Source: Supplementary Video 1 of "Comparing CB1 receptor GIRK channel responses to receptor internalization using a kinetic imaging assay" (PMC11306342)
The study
The authors use AtT20 cells (mouse pituitary line) stably expressing human CB1 tagged at its N-terminus with super-ecliptic pHluorin, a pH-sensitive green fluorescent protein that is bright at the neutral pH outside the cell and dimmer in acidic compartments. They compare how four cannabinoids affect potassium channel activity and receptor location.

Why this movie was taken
It shows the live imaging assay. Single cells are shown in five panels: a, control (vehicle); b, 10 µM CP55,940; c, 10 µM WIN55,212-2 (panel label; the matching figure legend says 1 µM); d, 7 µM Δ9-THC; e, 12 µM AEA (anandamide). False colour runs from dark blue (low) to yellow-white (high fluorescence). Lower left: true-colour green baseline image of many cells. Images are projections of z-stacks (20 sections, 1 µm), 40x, taken 5 min before compound addition, at addition (time 0), then every 5 min to 30 min. The first and last frames both read -00:05, so the file may loop. Scale bars 10 µm in panels a-e.

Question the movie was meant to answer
Does the tagged receptor's fluorescence change in level or distribution over time, and does this differ between control and each cannabinoid?

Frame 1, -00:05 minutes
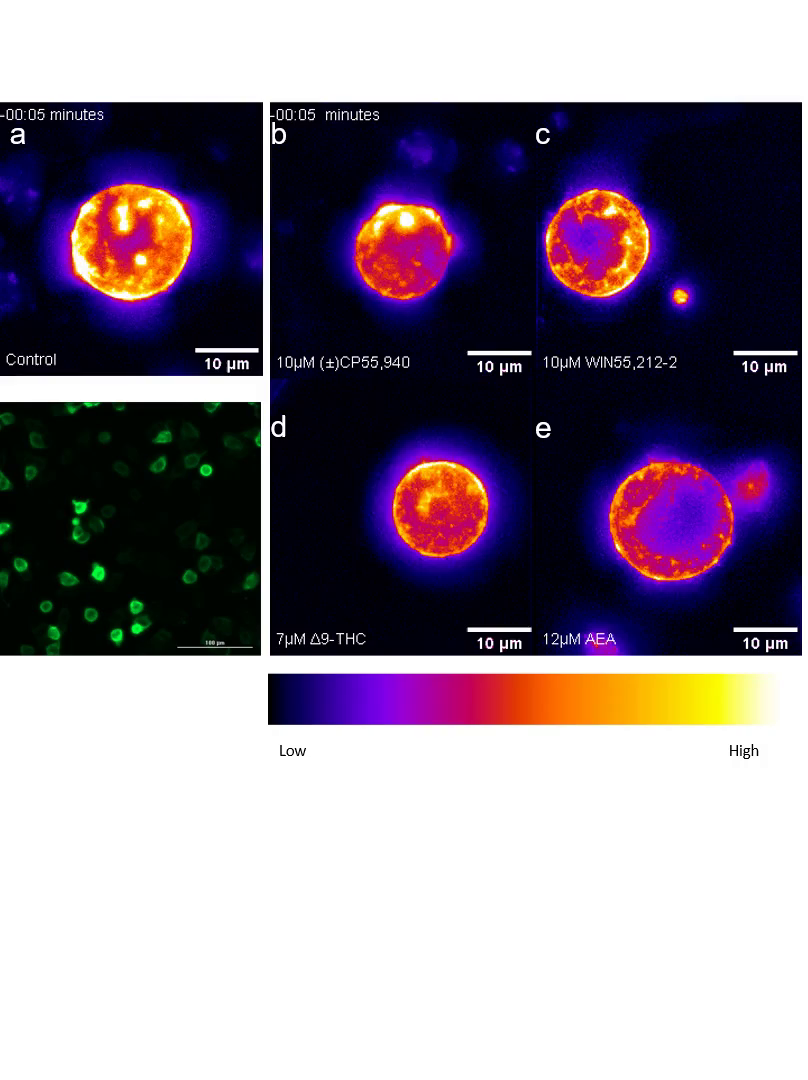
Each AtT20 cell carries human CB1, a Gi/o-coupled receptor whose N-terminus faces outward at the plasma membrane and into the lumen of internal compartments. The pHluorin there shines at the cell surface and dims when the receptor enters acidic endosomes. In these cells, activated CB1 releases Gβγ, which opens GIRK potassium channels. From other work, sustained agonist binding also leads GRKs to phosphorylate the receptor's tail and arrestins to bind it, and clathrin-coated pits then carry the receptor inward over minutes. The experiment asks whether four cannabinoids drive that loss of surface receptor to different extents.

No compound has been added yet, so all five cells show resting CB1. The receptor outlines each rounded cell in a bright, nearly continuous rim, as expected for a large surface pool. Patches inside the outline are brightest in the control and CP55,940 cells; they could be receptor in near-neutral secretory compartments such as the ER, or upper and lower membrane folds flattened by the projection. The WIN and AEA cells have a dim central area, probably the nucleus excluding receptor. The cells already differ in brightness and pattern, and the wider field shows uneven expression too, so each cell is best compared with its own baseline.

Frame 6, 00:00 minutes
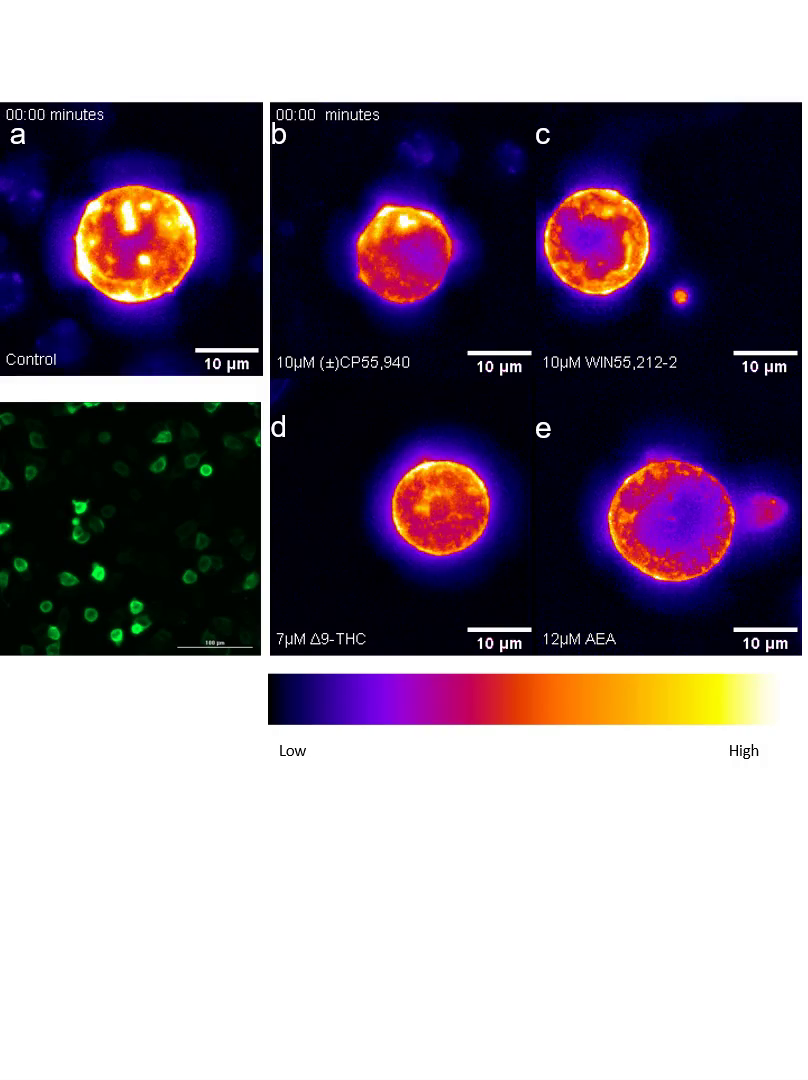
CB1 stays at the cell surface through this last baseline interval: all five cells keep a bright, nearly continuous receptor rim as compound is added. This is expected, because agonist has had little or no time to act. In other cells, G-protein signalling follows CB1 binding within seconds, but clathrin-mediated removal of receptor takes minutes.

The small changes therefore show how much untreated cells vary. The control cell keeps its bright internal patches with only slight reshaping, so these are lasting structures rather than passing vesicles. In the CP55,940 cell, the compact bright spot softens into a broader patch and the outline becomes slightly more angular, probably through cortical or membrane-fold movement, or a small focus shift. The internal pattern in the THC cell also evens out a little. A small receptor-bearing body beside the AEA cell shifts position, perhaps a loosely attached neighbour or fragment. Later drug effects must exceed this variation.

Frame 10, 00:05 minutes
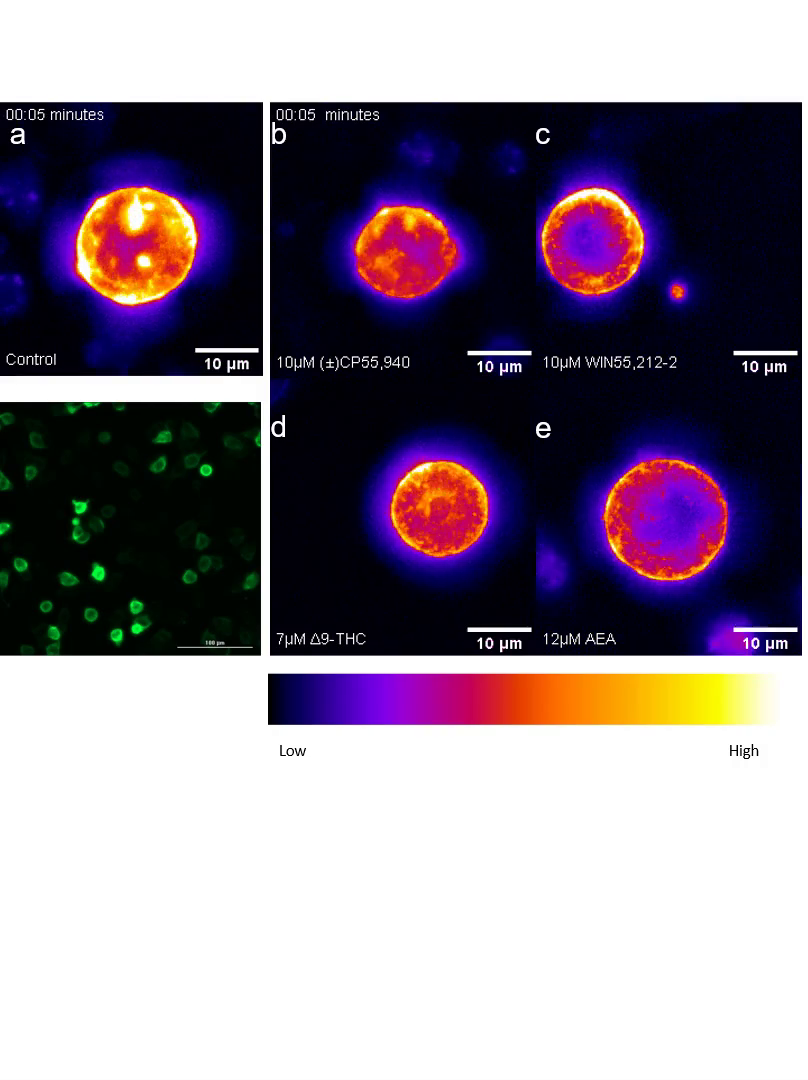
Five minutes into exposure, most visible CB1 is still at the surface: all five cells keep a receptor rim, and no clear new set of endosome-like spots appears inside. Even if endocytosis has begun, internalised receptor would dim as its compartment acidifies.

The CP55,940 and WIN cells change most. The CP55,940 cell loses its brightest patch, leaving weaker, scattered ones, and broadens with a bulge on one side; its bright cap fades by about a seventh while the rest brightens slightly, so receptor there is mostly rearranged. The WIN cell loses much of its irregular internal signal and about a tenth of its total. One arc of its rim brightens while the opposite side weakens, so the rim as a whole is unchanged. Early receptor removal could contribute, but folds flattening or the cell tilting would also fit. The small body beside this cell dims by a similar fraction, so bleaching or focus change in that field is possible even though the control, in its own field, keeps its patches.

The THC and AEA cells change little. The body beside the AEA cell has gone and others appear nearby, supporting loosely attached material, probably displaced by fluid flow.

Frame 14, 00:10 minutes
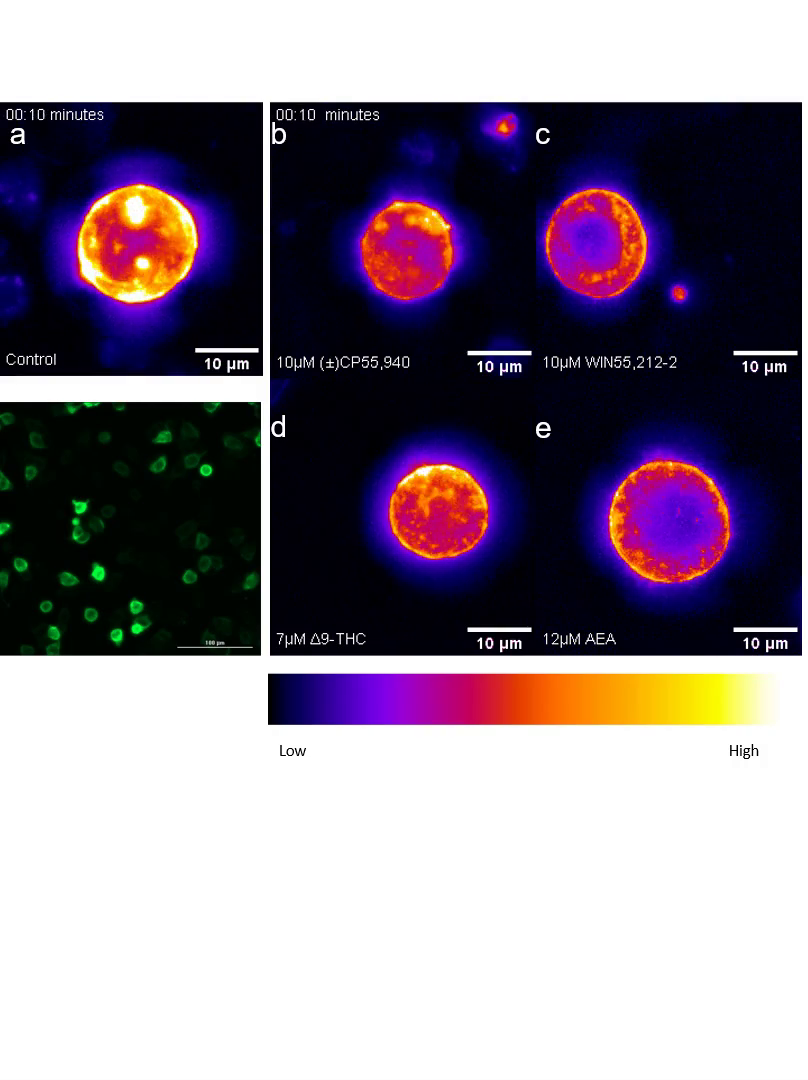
CB1 signal is now falling all around the surface of the WIN cell: the rim loses about 30% in five minutes and the cell as a whole about 15%, which fits agonist-driven internalisation but does not prove it. The bright arc of its rim has faded to a thinner, more even outline, so that enrichment was short-lived, but no other part of the rim gains to match. Patchy signal now stands out in a crescent beside the dim, probably nuclear area. This could be receptor in endosomes that have not fully acidified, or membranes brought into view as the cell rolled. The small body beside the cell also dims by about 14%, so bleaching or focus change may contribute.

The AEA cell's dim centre widens and patchy signal is left mainly near the rim, while its total signal holds, so this is redistribution or a shift of the cell. The CP55,940 cell narrows, keeps a few bright spots near one edge and loses a further 5%. The THC cell instead brightens along one cap, suggesting local redistribution or membrane folding.

The control's rim and patches persist, though it cannot exclude bleaching in another cell's field.

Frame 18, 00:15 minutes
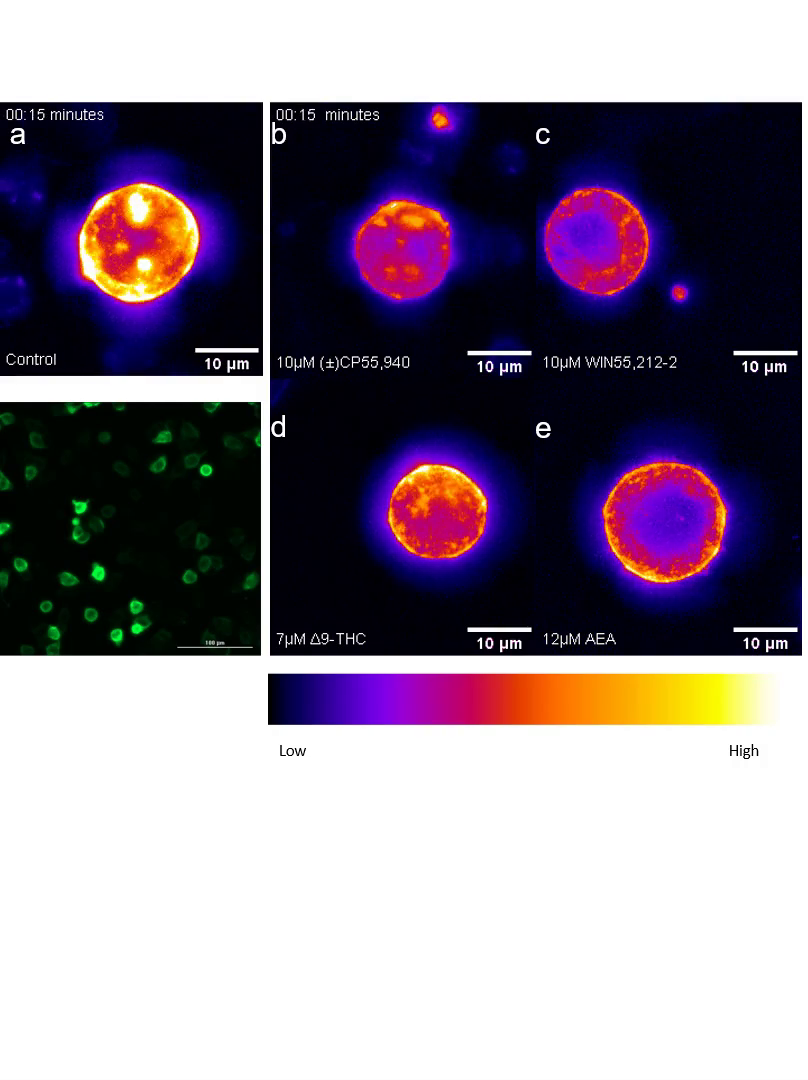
CB1 signal now falls clearly in both the CP55,940 and WIN cells, by about a tenth of each cell's total in five minutes, as expected if agonist moves receptor from neutral surroundings into acidic compartments. Most of the CP55,940 cell dims between its patches, while a brighter cap and a few inner patches remain, so receptor loss is probably uneven, or some receptor sits in membrane folds or compartments not yet acidified. In the WIN cell, the crescent beside the probable nucleus fades and the rim thins again, becoming faint along the side nearest the nucleus. The nuclear area shifts by only about 1 µm toward that rim, and both rim and crescent lose signal, so rolling alone is unlikely; acidifying endosomes would fit, though bleaching or a focus change could contribute, since the small body nearby dims by about 8%.

The THC cell keeps its rim and bright cap, as might be expected of a partial agonist that recruited no detectable arrestin to CB1 in HEK cells (PMC6468047). The AEA cell keeps its dim centre, but its rim strengthens in places, which argues against steady surface loss there. The control stays bright.

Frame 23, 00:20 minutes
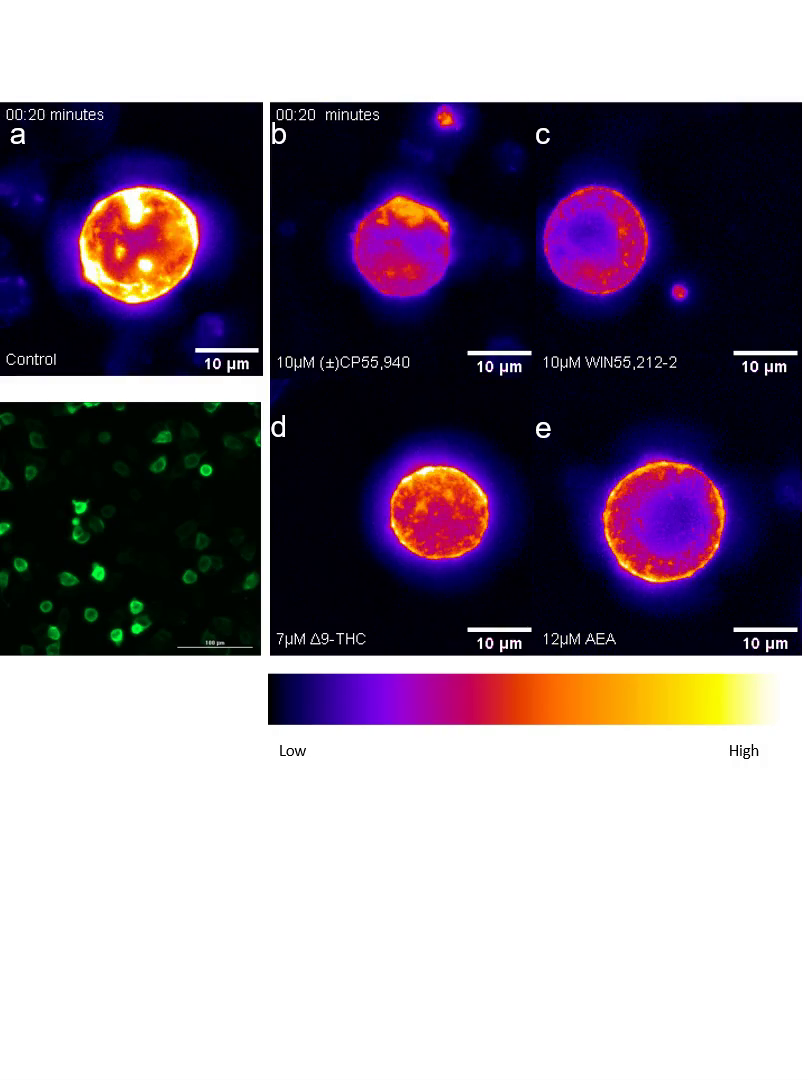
CB1 keeps losing signal in the CP55,940 and WIN cells, as expected if endocytosis and acidification outpace recycling and delivery of new receptor. The WIN cell dims most evenly: its rim thins further, and the crescent beside the probable nucleus breaks into fine spots. These may be endosomes not yet fully acidified, or remaining surface clusters. In the CP55,940 cell, the side rim and lower inner patches weaken, but the bright cap merges and pushes out into a blunt peak. The cortex there is probably bulging or folding, stacking membrane in the projection, so the cap need not mean receptor delivery.

The AEA cell's dim area shifts off-centre and patchy receptor returns on the opposite side while the rim stays strong. The earlier widening of that area therefore probably owed more to nuclear movement or cell rolling than to receptor loss. The THC cell's cap shrinks slightly, but its rim and scattered patches persist. The control reshapes its patches without net dimming.

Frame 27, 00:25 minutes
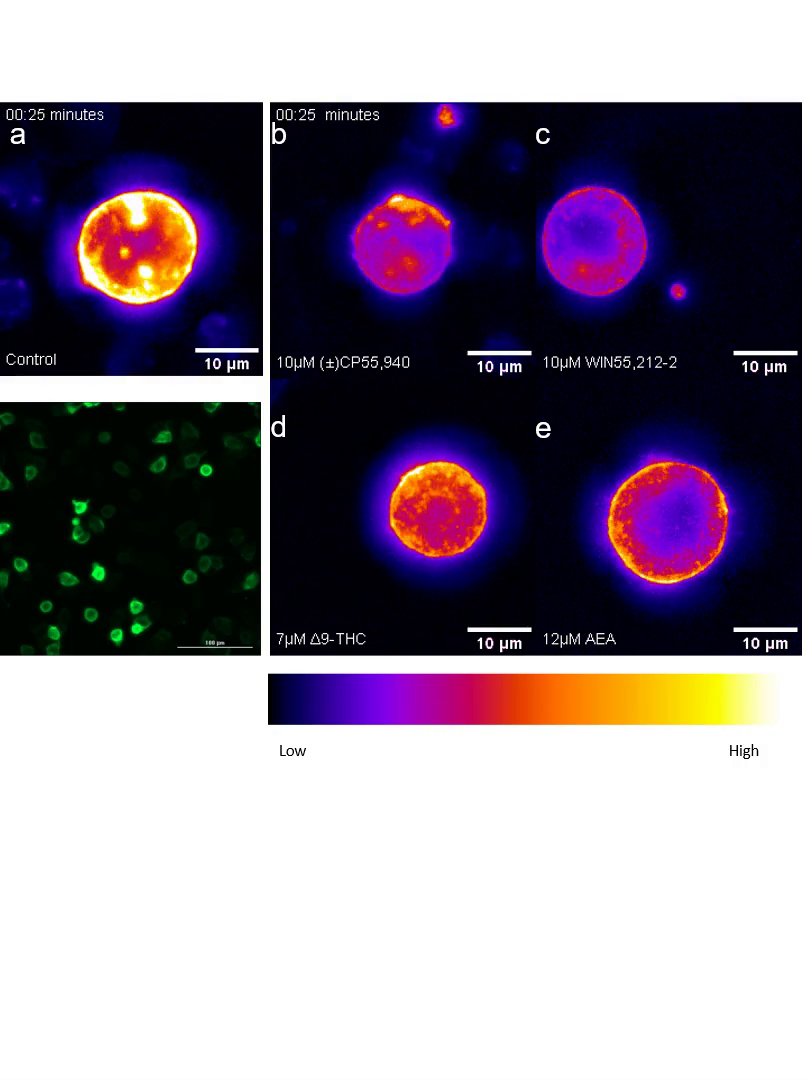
CB1 keeps leaving the bright, neutral-pH pool in the CP55,940 and WIN cells, with no plateau yet, so removal and acidification probably still outpace recycling. The WIN cell loses another tenth of its signal. Most of the fine spots beside its probable nucleus fade, leaving diffuse signal and a weak patch near one pole, and the rim dims too. The spots were therefore short-lived, as expected of acidifying endosomes or of surface clusters being internalised, although bleaching may take a smaller share, since the body beside the cell dims by about 5%.

In the CP55,940 cell, the broad cap shrinks to a narrow bright ridge at the bulge, supporting folded or stacked membrane there, while the sides dim and two inner patches persist. A receptor-bearing body at the edge of this field also fades by roughly a tenth, so it gives no evidence that the loss is confined to the cell.

The THC cell keeps its rim as its inner patches even out. The AEA cell's rim thins along one side but stays strong opposite, suggesting redistribution or tilt rather than general loss. The control's rim and main patches persist, though its interior dims slightly between them.

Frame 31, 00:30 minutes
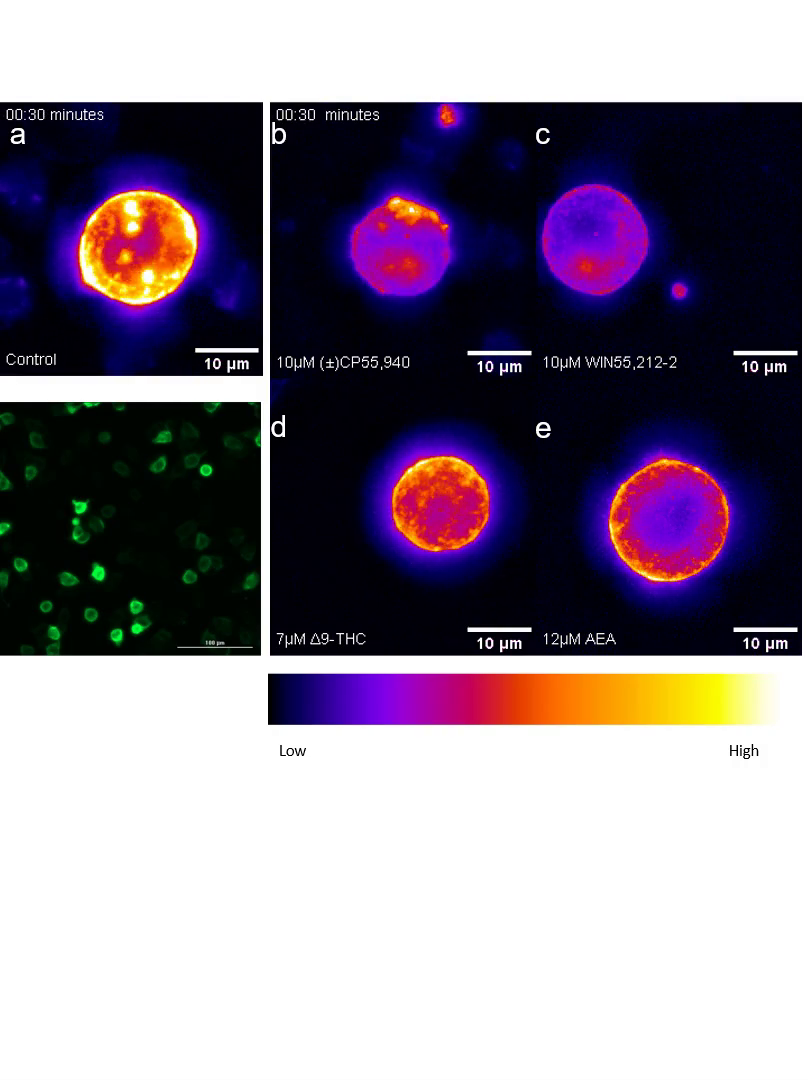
CB1 in the WIN cell continues to leave the bright, neutral-pH pool at 30 minutes: the rim fades to a faint outline and the crescent beside the probable nucleus evens out, leaving one compact patch near the pole. That patch could be receptor gathered in a weakly acidic recycling or secretory compartment, or a remaining membrane fold.

The CP55,940 cell's loss is now more uneven than progressive. Its sides and middle dim further, but the ridge breaks into a broader cluster of bright spots and the lower inner patches merge. Cortical folds are probably rearranging there, and locally retained or recycled receptor could also contribute.

The THC cell keeps its rim and patches, and the AEA cell keeps a strong rim around its dim centre, so neither shows clear net loss. The control's largest patch splits in two without general dimming. These single cells suggest that the two synthetic agonists reduce surface CB1 most, but ranking the drugs needs many cells.

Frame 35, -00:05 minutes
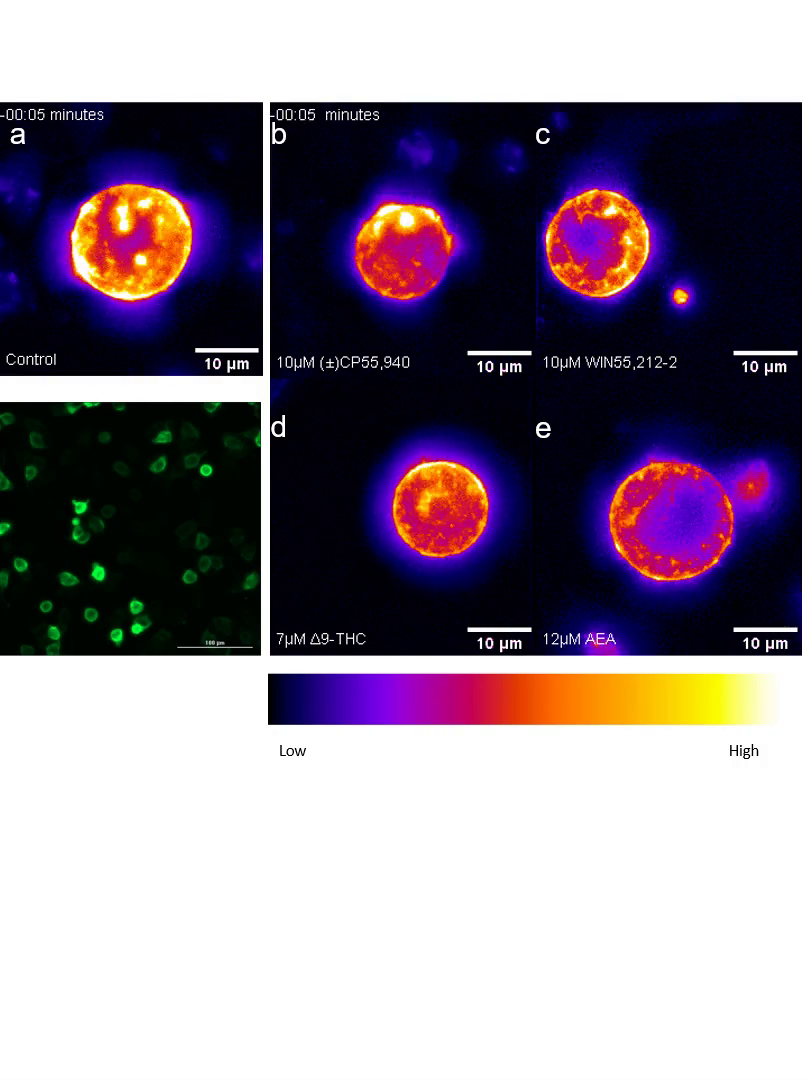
The cells have not regained receptor: the clock has returned to -00:05, so the movie has looped to the untreated state. This puts start and end side by side. The WIN cell shows the largest net loss of bright, neutral-pH CB1, about half of its signal, from a strong rim and patchy interior at baseline to a faint outline with one weak patch. The CP55,940 cell loses about a third. Its cap is still its brightest part, but it has dimmed by a quarter or more, much like the middle and lower regions, so this cell has lost receptor signal throughout. The control and THC cells keep similar rims, the AEA cell's rim is somewhat brighter at the end, and all three mostly rearrange internal signal.

Agonist-driven endocytosis and acidification remain a likely cause, but the small receptor-bearing body beside the WIN cell also loses over half its signal. If it is a membrane fragment unable to traffic receptor, focus drift, bleaching or quenching probably contributed in that field; if it is living, its receptor could have internalised too.

